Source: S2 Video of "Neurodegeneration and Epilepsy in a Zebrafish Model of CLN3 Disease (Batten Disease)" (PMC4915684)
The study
The authors inject an antisense morpholino against cln3 into one- to two-cell zebrafish embryos to reduce Cln3 protein, and examine the embryos and larvae for anatomy, nervous system, behaviour and survival. CLN3 disease is an inherited lysosomal storage disorder of children.

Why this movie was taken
It is part of the test of spontaneous movement (coiling and tail flicking), with uninjected wild-type embryos filmed separately in a companion movie (S1 Video). Here all embryos are 36 hours post-fertilisation and were injected with 1.6 ng cln3 ATG morpholino. A group of 10, still in their chorions (the round transparent shells), lies in a petri dish and is filmed through a stereomicroscope in transmitted light; there is no fluorescent marker. Single panel, greyscale; the iSkysoft logo is a video-software watermark. Original recordings were 3 min at 30 frames per second; the file was converted and many frames are repeats, so its real time span is unsure. No clock or scale bar.

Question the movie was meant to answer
Do these embryos move spontaneously inside their chorions, and if so how often, and what form and extent do the movements have?

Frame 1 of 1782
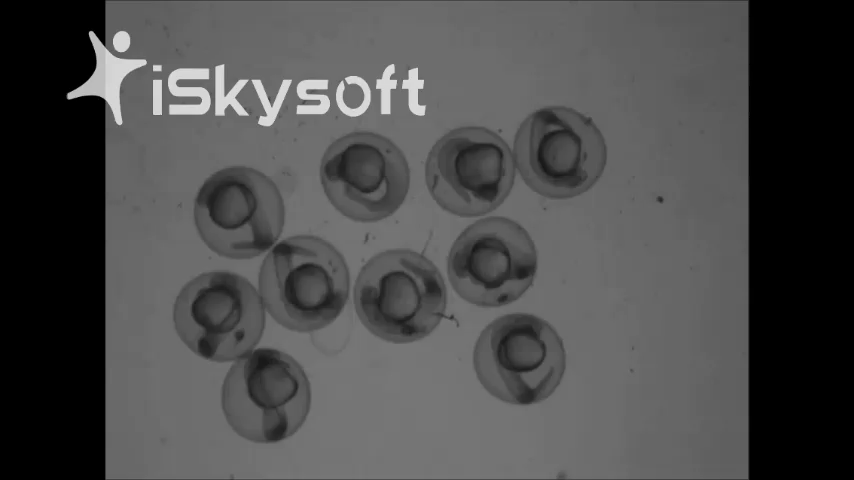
Ten cln3 morphants, nominally 36 hours post-fertilisation, lie curled inside intact chorions, each carrying its head and trunk around a large, optically dense yolk. In a healthy zebrafish, spinal motor neurons drive the axial muscle on either side of the trunk, and alternating activity bends the tail from side to side. Other work shows that spontaneous coiling begins near 17 hours in an electrically coupled spinal network, needs no brain input, and peaks within a few hours. Chemical synapses then take over more of the drive, so by 36 hours wild types make only occasional coils or flicks.

The morpholino blocks translation of Cln3, a membrane protein of lysosomes and endosomes. The film asks whether this circuit and its muscle still produce movement when Cln3 is reduced, and of what frequency, form and extent.

The bodies have formed recognisable heads and extended tails, some folded back on themselves within the chorion, as in the embryo at the lower right of the group. The dark patches along several tails are probably where the body turns toward the lens. These postures are the baseline: one frame cannot separate a resting bend from a contraction, and fine defects are unresolved here.

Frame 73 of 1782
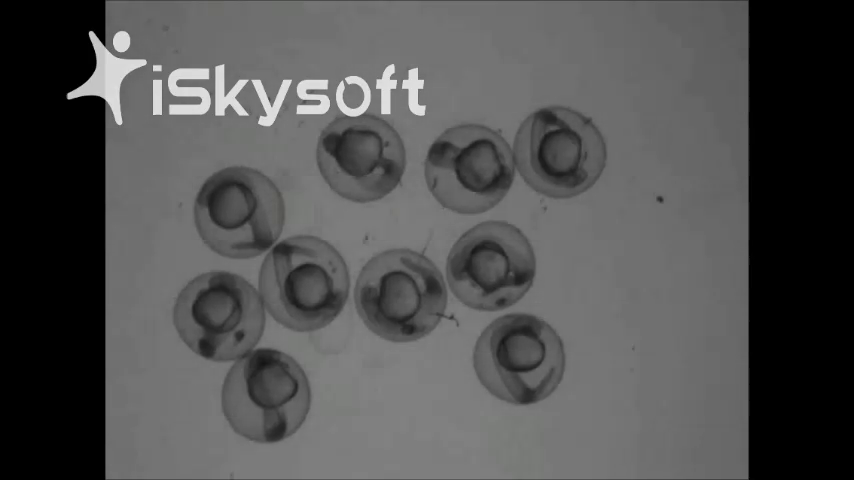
One morphant, the embryo just left of the top-right one, has clearly contracted, so axial muscle can still bend the trunk with Cln3 targeted. Its trunk leaves its smooth arc beside the yolk within the first few frames; the tail then swings outward slowly and forms a bend that is still held at the end. A dark patch appears at this new bend, supporting the idea that such patches mark the body turning toward the lens. A fast change followed by a slow return fits a brief contraction and then relaxation inside the shell.

Its left-hand neighbour differs: its tail turns gradually and its chorion travels across the dish, but no abrupt bend appears. It is probably rolling and settling, perhaps after a contraction before the film began, though a weak sustained push against the shell is possible. The embryo just below this pair also turns only slightly and smoothly, probably passively.

Spinal motor output is the likely drive of the one clear movement. The other seven hold their postures, but so short a stretch cannot show whether movement is rarer than in wild types.

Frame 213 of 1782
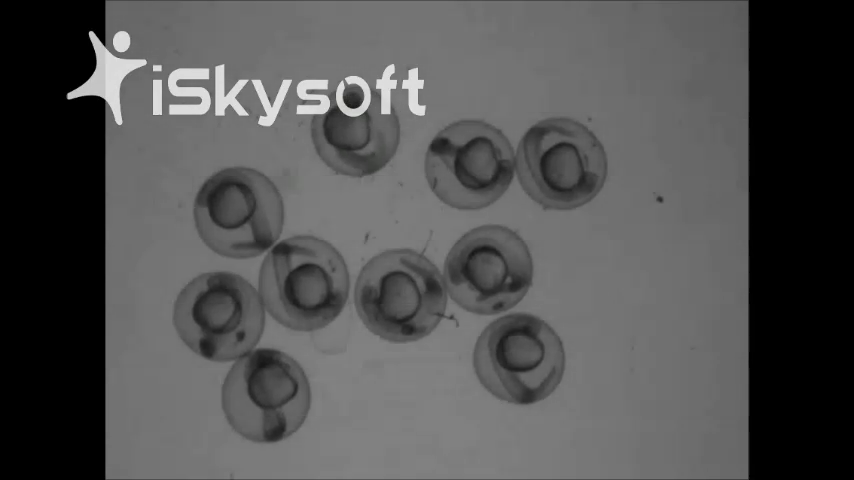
Spinal motor output now drives two further morphants, making three that have clearly contracted. The top-right embryo is first: near mid-interval its folded trunk abruptly swings out into a smooth arc, its yolk is pushed aside and its chorion shifts. The dark patch disappears with the fold, again consistent with the body turning toward the lens there, and a broad bend slowly begins to re-form.

The embryo under the watermark at first only turns slowly and then holds. Later in the interval it contracts abruptly: its trunk sweeps across, its tail tucks against the yolk, extends and sweeps again before the end, while its chorion travels. Such a series suggests repeated bursts of spinal motor output rather than one twitch.

The embryo between them keeps its tight bend throughout, so the bend is now probably a resting posture within the shell rather than a sustained contraction. The one below it turns only slightly and smoothly, probably rolling with its shell. The other six stay still. Activity is therefore uneven across siblings, perhaps through intermittent firing or variable morpholino dose; frequency needs longer observation and the wild-type film.

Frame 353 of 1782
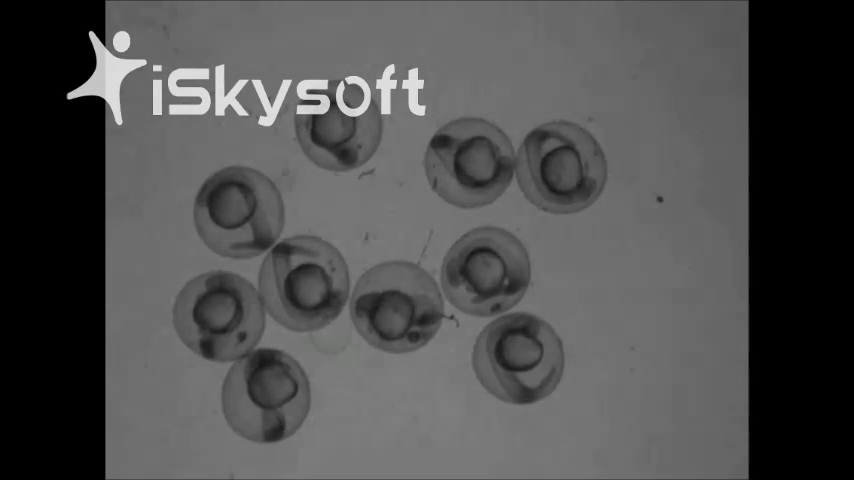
Spinal motor output has now become visible in a new embryo. The central morphant, quiet until now, goes through a bout of strong trunk movements: its tail first withdraws from beside the yolk, refolds and pauses, then swings out again and, after a sweep that blurs it, ends tucked close to the yolk. The yolk and head are displaced too and the chorion shifts, so contraction moves the whole body, not just the tail tip. The return and repeat fit renewed axial muscle bending, but whether left and right sides alternate cannot be resolved.

The embryo under the watermark refolds early, then mostly holds its posture, a pause between bouts. The top-right embryo's trunk closes slowly back toward its earlier fold with no abrupt bend, probably settling rather than contracting. The central embryo's right-hand neighbour shifts with little change in posture, probably passively.

Four of ten have now clearly moved at different times, favouring intermittent firing over a fixed split into active and inactive siblings. The five embryos at the left and lower right remain still.

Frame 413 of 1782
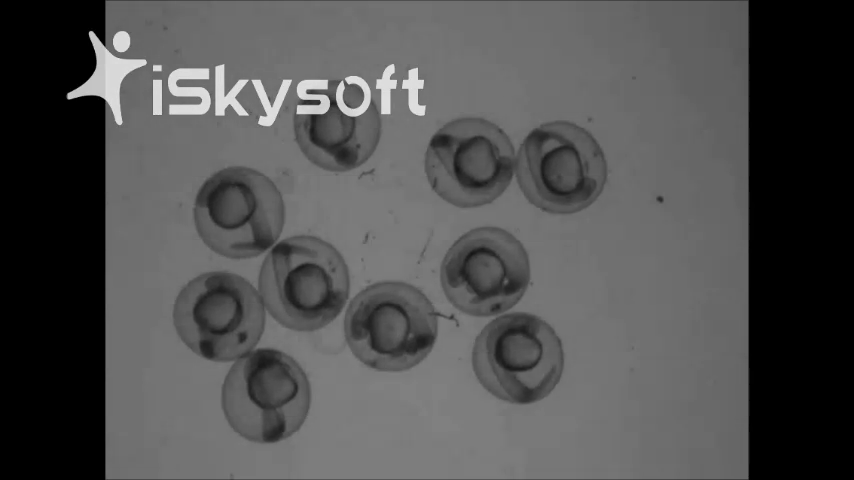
The central morphant is finishing its bout, and it is the only embryo still clearly moving. Early in the interval its axial muscle bends the body again: the dark region beside the yolk enlarges, briefly disappears, and returns nearer the shell as the trunk sweeps into a smoother arc around the yolk. After that the posture changes only slowly as the body settles, so the strong contractions have probably ended and the muscle is relaxing. The chorion keeps sliding away from its right-hand neighbour at a falling rate. This late travel is probably passive rolling after the body's weight shifted, so chorion displacement overstates how long the muscle is active.

The other nine hold their postures, including the three that moved earlier, apart from a slight shift under the watermark. Their return to quiet supports spinal motor output arriving in separate bouts with rests between. Whether these rests are longer than in wild types still needs the companion film.

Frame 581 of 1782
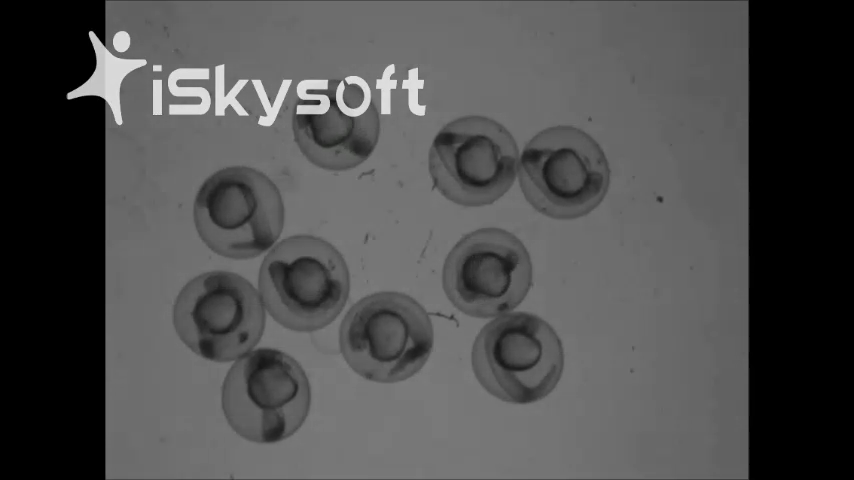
Spinal motor output reaches two more morphants, so six of ten have now clearly moved, and several bouts overlap. The embryo below the top pair stays quiet until mid-interval, then abruptly draws its tail against the yolk, slowly lets it out to a new position, and draws it in again near the end, displacing the yolk. Late on, the central embryo's left-hand neighbour pulls its folded tail in beside the yolk. Its chorion hardly shifts, so a passive nudge is unlikely.

The embryo under the watermark makes the longest bout: from mid-interval its tail snaps in against the yolk and slides out again at least three times. Each draw-in is abrupt and each return slower, as expected if axial muscle contracts briefly and then relaxes.

The central embryo draws its tail in once more before it settles outward, so my note that its strong contractions had ended was premature. Soon afterwards the top-right embryo pulls in its trunk, then lets it out into a tighter fold with a dark patch at the bend and holds.

These staggered bouts support independent, intermittent circuit firing in each embryo. The four still embryos may simply be between bouts.

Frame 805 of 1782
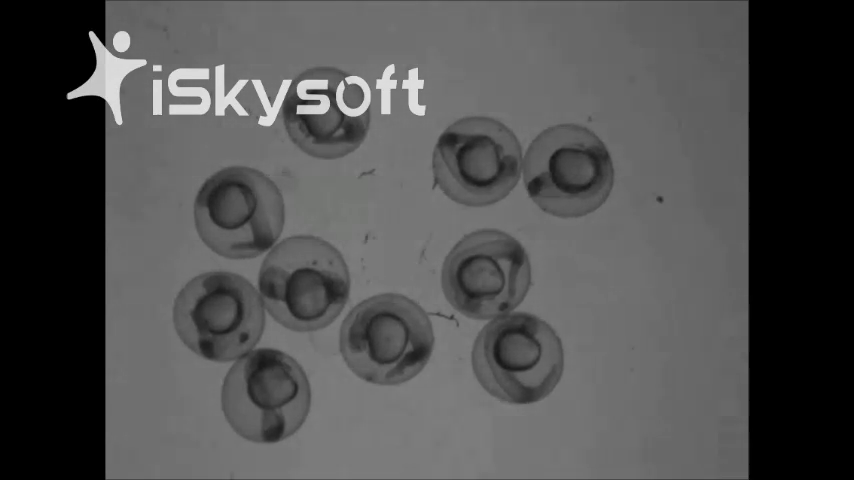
Spinal motor output returns to morphants that had already moved; no new embryo joins, so the count stays at six of ten. The central embryo's left-hand neighbour has the strongest bout: its tail folds out, tucks back beside the yolk, then sweeps along the shell as the yolk is pushed to the opposite side. It then refolds and holds still. The embryo below the top pair swings its tail out, partly retracts it and extends it again before resting. The watermark embryo refolds early, then stops as its chorion comes to rest.

The top-right embryo is quiet until mid-interval, then tucks, displaces its yolk and ends with its fold on the other side, a larger change of posture than its earlier switches.

Chorions touching the vigorous left-hand neighbour hold embryos that stay still, so contact between shells does not obviously trigger movement, favouring spontaneous firing within each embryo. The central embryo is now resting. The four still embryos remain so, making a persistent difference among siblings more plausible than before.

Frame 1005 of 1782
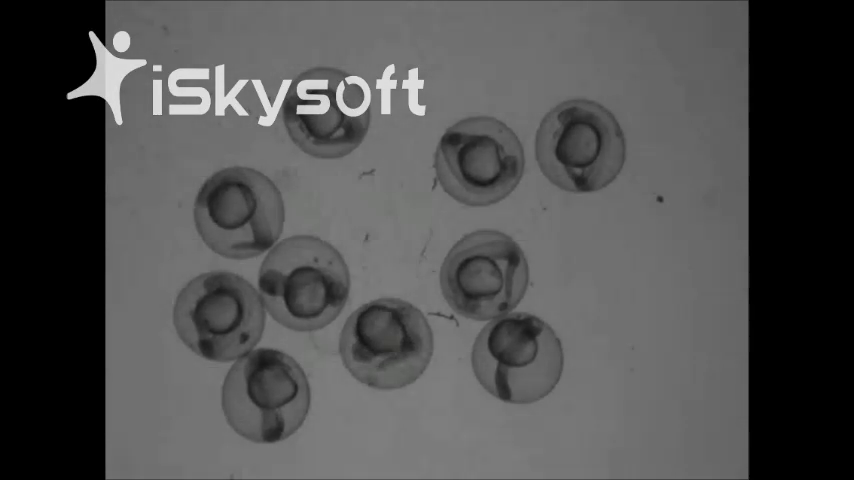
Spinal motor output has now reached a seventh morphant, the lower-right embryo, weakening my suggestion of a persistent difference among siblings: three on the left remain without clear movement. Its trunk rests until mid-interval, then whips through several postures in quick succession: the tail sweeps across the shell, tucks against the yolk, swings out, tucks and opens again. The body rolls so that the yolk looks darker, and the tail settles pointing away from it. Several bends in one bout show that its first visible movement is vigorous. The embryo whose chorion touches it above keeps its posture, again arguing against contact as a sufficient trigger.

Earlier, the top-right embryo continues its own strong bout: its tail sweeps up along the shell and tucks against the yolk, and the cycle repeats while its chorion separates from its neighbour. It then settles with its folded tail below the yolk. The central embryo rests until very late, when it refolds its tail beneath a displaced yolk, ending its pause.

Cln3-targeted embryos thus can still produce vigorous contractions after long rests; the wild-type film is needed to judge whether those rests are abnormal.

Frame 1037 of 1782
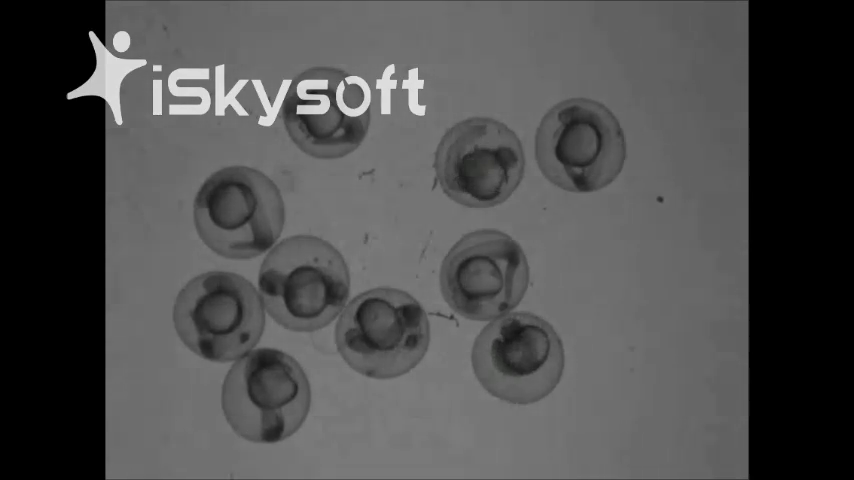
Two morphants contract abruptly in this short interval while a third finishes an earlier bout; all had moved before, so the count stays at seven of ten. The central embryo completes the movement it began earlier: its tail swings up beside the yolk, then settles more slowly with a dark patch where the body probably turns toward the lens. Much of this is probably return from the contraction rather than a new one. The smaller round dark spot beside it lies at the shell and is probably debris.

The lower-right embryo holds its extended tail until well past mid-interval, then abruptly withdraws it toward the yolk, which shifts and darkens as the body rolls. This second bout shows that its first movement was not an isolated event. Moments later, the embryo just left of the top-right one loses its long-held bend and thrusts its yolk across the shell. Its muscle and circuit therefore remained excitable through a very long quiet period.

The embryo lying between these last two stays still despite touching the lower-right shell, so their close timing is more likely coincidence than contact or a dish-wide disturbance. The three quiet embryos on the left remain still.

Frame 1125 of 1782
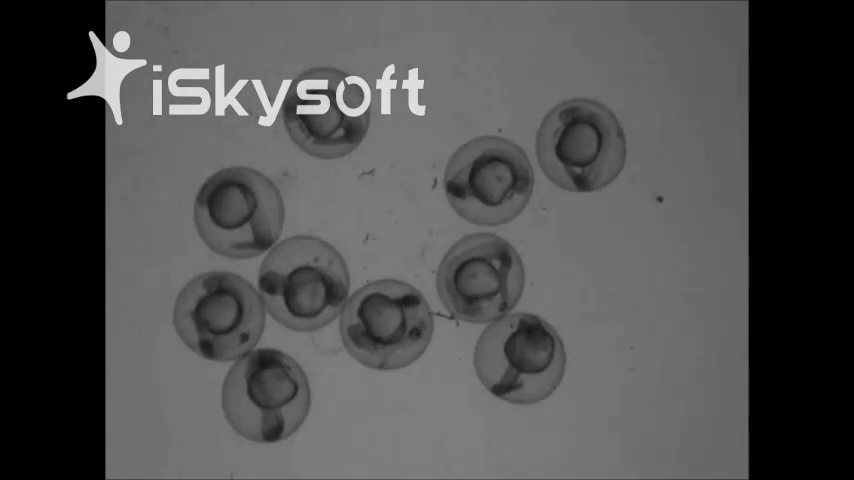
Both morphants that had just contracted now re-extend their tails, so the axial muscle completes a bend-and-return cycle rather than locking in contraction. The lower-right embryo swings its withdrawn tail out from the yolk early on, then only turns slowly as its body settles. Relaxation or a pull from the opposite flank could produce the return; this view cannot separate them.

The embryo left of the top-right one also extends its tail early and holds it, then briefly draws it back against the yolk before extending it again. Its bout therefore contains at least two bends with a pause between, which fits repeated bursts of spinal motor output. Its chorion keeps moving, probably because each bend shifts the body's weight.

The central embryo merely settles, and the embryo between the two active ones keeps its posture while its shell shifts, so its displacement is probably passive. The other six stay quiet, leaving the count at seven of ten.

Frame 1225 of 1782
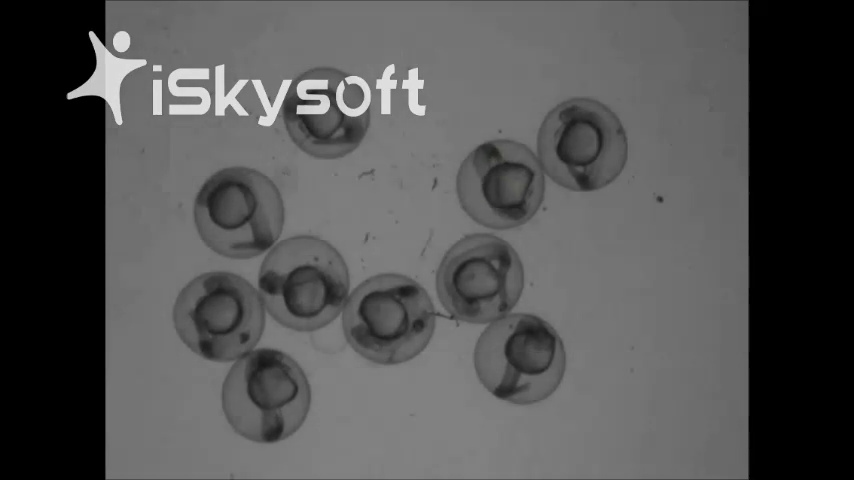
Spinal motor output returns to the embryo left of the top-right one, which makes the only strong movement here, so the count stays at seven of ten. It rests with its tail extended until nearly mid-interval, then draws the tail in against the yolk. The whole body then turns: the trunk swings to the far side of the shell, the tail sweeps out along the shell wall, and finally folds back while the yolk is left pressed to the opposite side. This sequence of postures suggests several axial contractions close together rather than one twitch, though left-right alternation is unresolved. The yolk's angular outline probably reflects the body's turn, perhaps with some squeezing.

Its shell travels until it meets the top-right embryo, which stays still, again giving no sign that contact triggers movement.

The lower-right embryo's tail only turns slowly, consistent with settling, and the central embryo keeps its posture as its shell slides slightly. After its long early rest, this newly active morphant has now moved repeatedly, so activity is clustered in time within an individual.

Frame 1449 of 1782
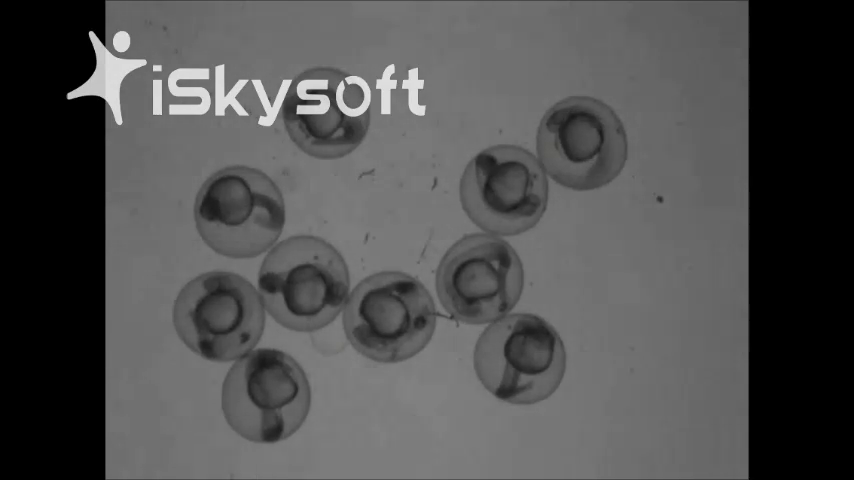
Spinal motor output has now reached an eighth morphant, the uppermost of the left-hand group, further weakening the idea of fixed active and inactive siblings. It rests with its tail tip folded until just before mid-interval. Its trunk then unfolds and wraps under the yolk, opens out along the shell, swings inward, and finally bends sharply toward the shell wall, while the head and yolk turn with it. So many postures in quick succession fit a bout of repeated axial contractions, though left-right alternation remains unresolved. The first visible movement is therefore vigorous, which argues that long quiet reflected infrequent firing rather than weak muscle. Its chorion barely moves, so shell travel can also underestimate activity.

Late on, the top-right embryo loses its folded tail and takes up a smooth arc, again switching posture. Its touching neighbour turns early and then settles. The other seven hold their postures, leaving two left-hand embryos without clear movement so far.

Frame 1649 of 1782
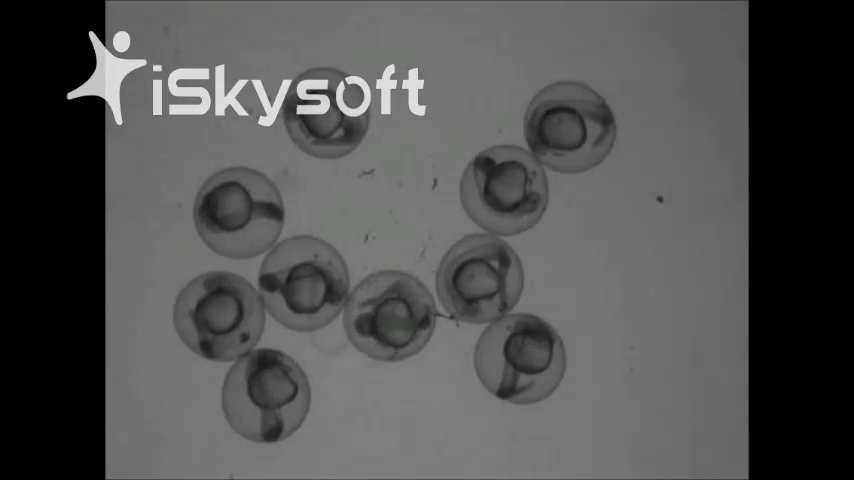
Spinal motor output returns to three morphants that had moved before, so the count stays at eight of ten. The top-right embryo continues the bout it began late in the last interval. Its tail draws in against the yolk and slides out, sweeps along the shell as the yolk is displaced, and then repeats this tuck and sweep past mid-interval. It finally rests with its trunk spanning the far side of the yolk and its tail folded back. So long a series points to many axial contractions in one bout.

The uppermost left-hand embryo, the last to become active, contracts twice more. Early, and again near the end after a long hold, it snaps its tail in beside the yolk and lets it out more slowly to nearly the same place. Its first bout was therefore not an isolated event, and its chorion again barely moves.

The central embryo rests almost throughout, then abruptly reorients its trunk and yolk at the very end, with little shell movement. Its circuit thus remains excitable after another long pause.

The other seven, including the two never clearly active, hold their postures.

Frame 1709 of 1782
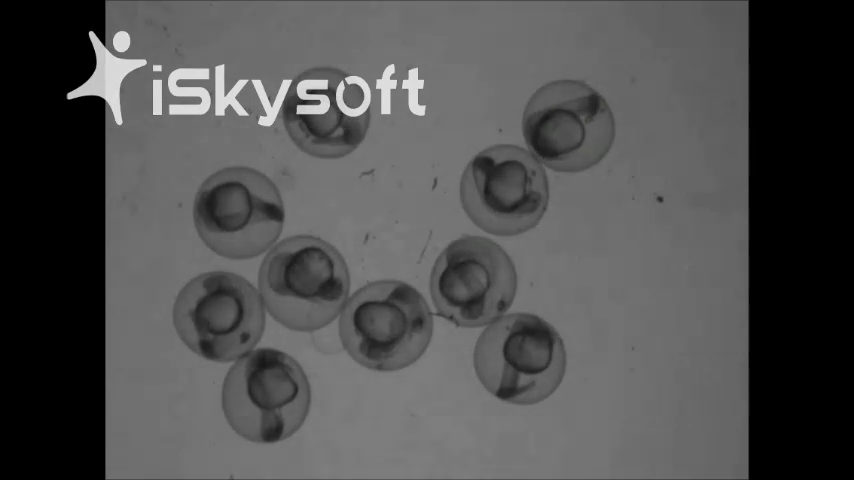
Spinal motor output drives four morphants in closely overlapping bouts, the most concurrent activity so far. All had moved before, so the count stays at eight of ten. The top-right embryo begins first: its fold opens into a smooth trunk arc, tucks tightly against a displaced yolk, then extends toward the shell. This is a bend-and-return cycle.

The embryo below the top pair then reorients its head and trunk around the yolk and largely settles. The central embryo, after holding roughly still, turns again, ending with its head and yolk rotated. Its left-hand neighbour moves last, thrusting its yolk across the shell and refolding its trunk.

The central embryo's shell touches the left-hand one, so mechanical stimulation of sensory neurons could have contributed; this weakens my earlier case against contact. Yet other touching siblings stay still, and the top-right embryo is not in this row. Coincident spontaneous firing or a shared disturbance remains possible. The two never-active embryos still hold their postures.

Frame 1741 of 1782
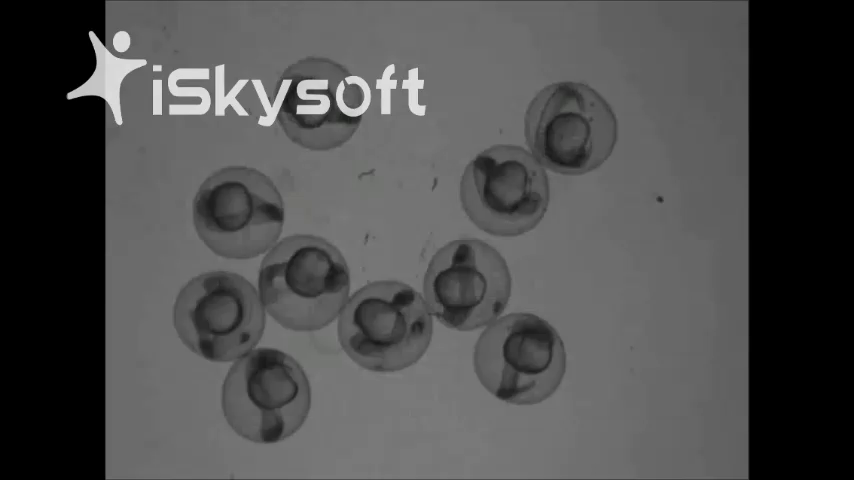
Spinal motor output is now confined to two morphants, while the cluster of overlapping bouts subsides. The top-right embryo continues its bout: its extended trunk sweeps into an arc around the yolk, then abruptly tucks into dark folds beside it and pauses before opening again near the end. This second tuck-and-extend cycle shows repeated axial contraction with brief holds between, though which flank contracts each time is unresolved. Its touching neighbour stays still throughout, again showing that contact with a vigorous sibling is not a sufficient trigger.

The watermark embryo, long quiet, bends its trunk across the body early, then takes up a new posture with its tail extended as its chorion shifts.

The central embryo, its left-hand neighbour and the embryo below the top pair turn only gradually into steady postures, which fits relaxation and settling rather than new contractions. The other five, including the two never clearly active, hold still, so the count remains eight of ten.

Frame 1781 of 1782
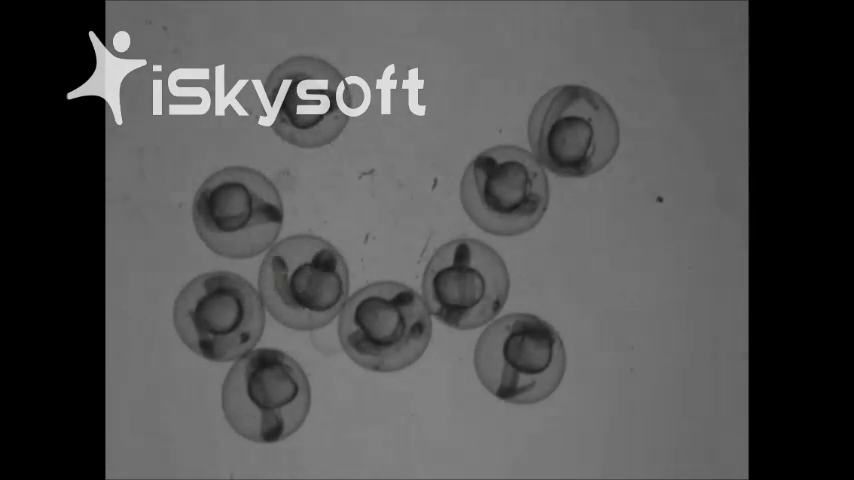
Spinal motor output is still arriving as the film closes, again in morphants that had moved before. The central embryo's left-hand neighbour rests almost throughout, then abruptly rolls at the very end: its yolk is thrust across the shell, a dense body region swings from beside the yolk to above it, and the tail refolds along the opposite wall. So large a change after a hold fits a fresh axial contraction, a second bout soon after its last. Siblings in touching shells keep still, although the film ends too soon to exclude a delayed response.

The watermark embryo draws in its extended tail before mid-interval, slowly lets it out, and draws it in again just before the end while its chorion slides on, so its bout is unfinished. The top-right embryo's trunk opens along the shell and settles.

Eight of ten Cln3-targeted embryos have clearly moved, in about 32 separate bouts, often of the whole body. In the wild-type companion film, of nearly the same number of frames, three of ten move in five bouts. These morphants are thus more active than that wild-type group, not less. Two left-hand embryos never clearly moved, but most wild types did not either.

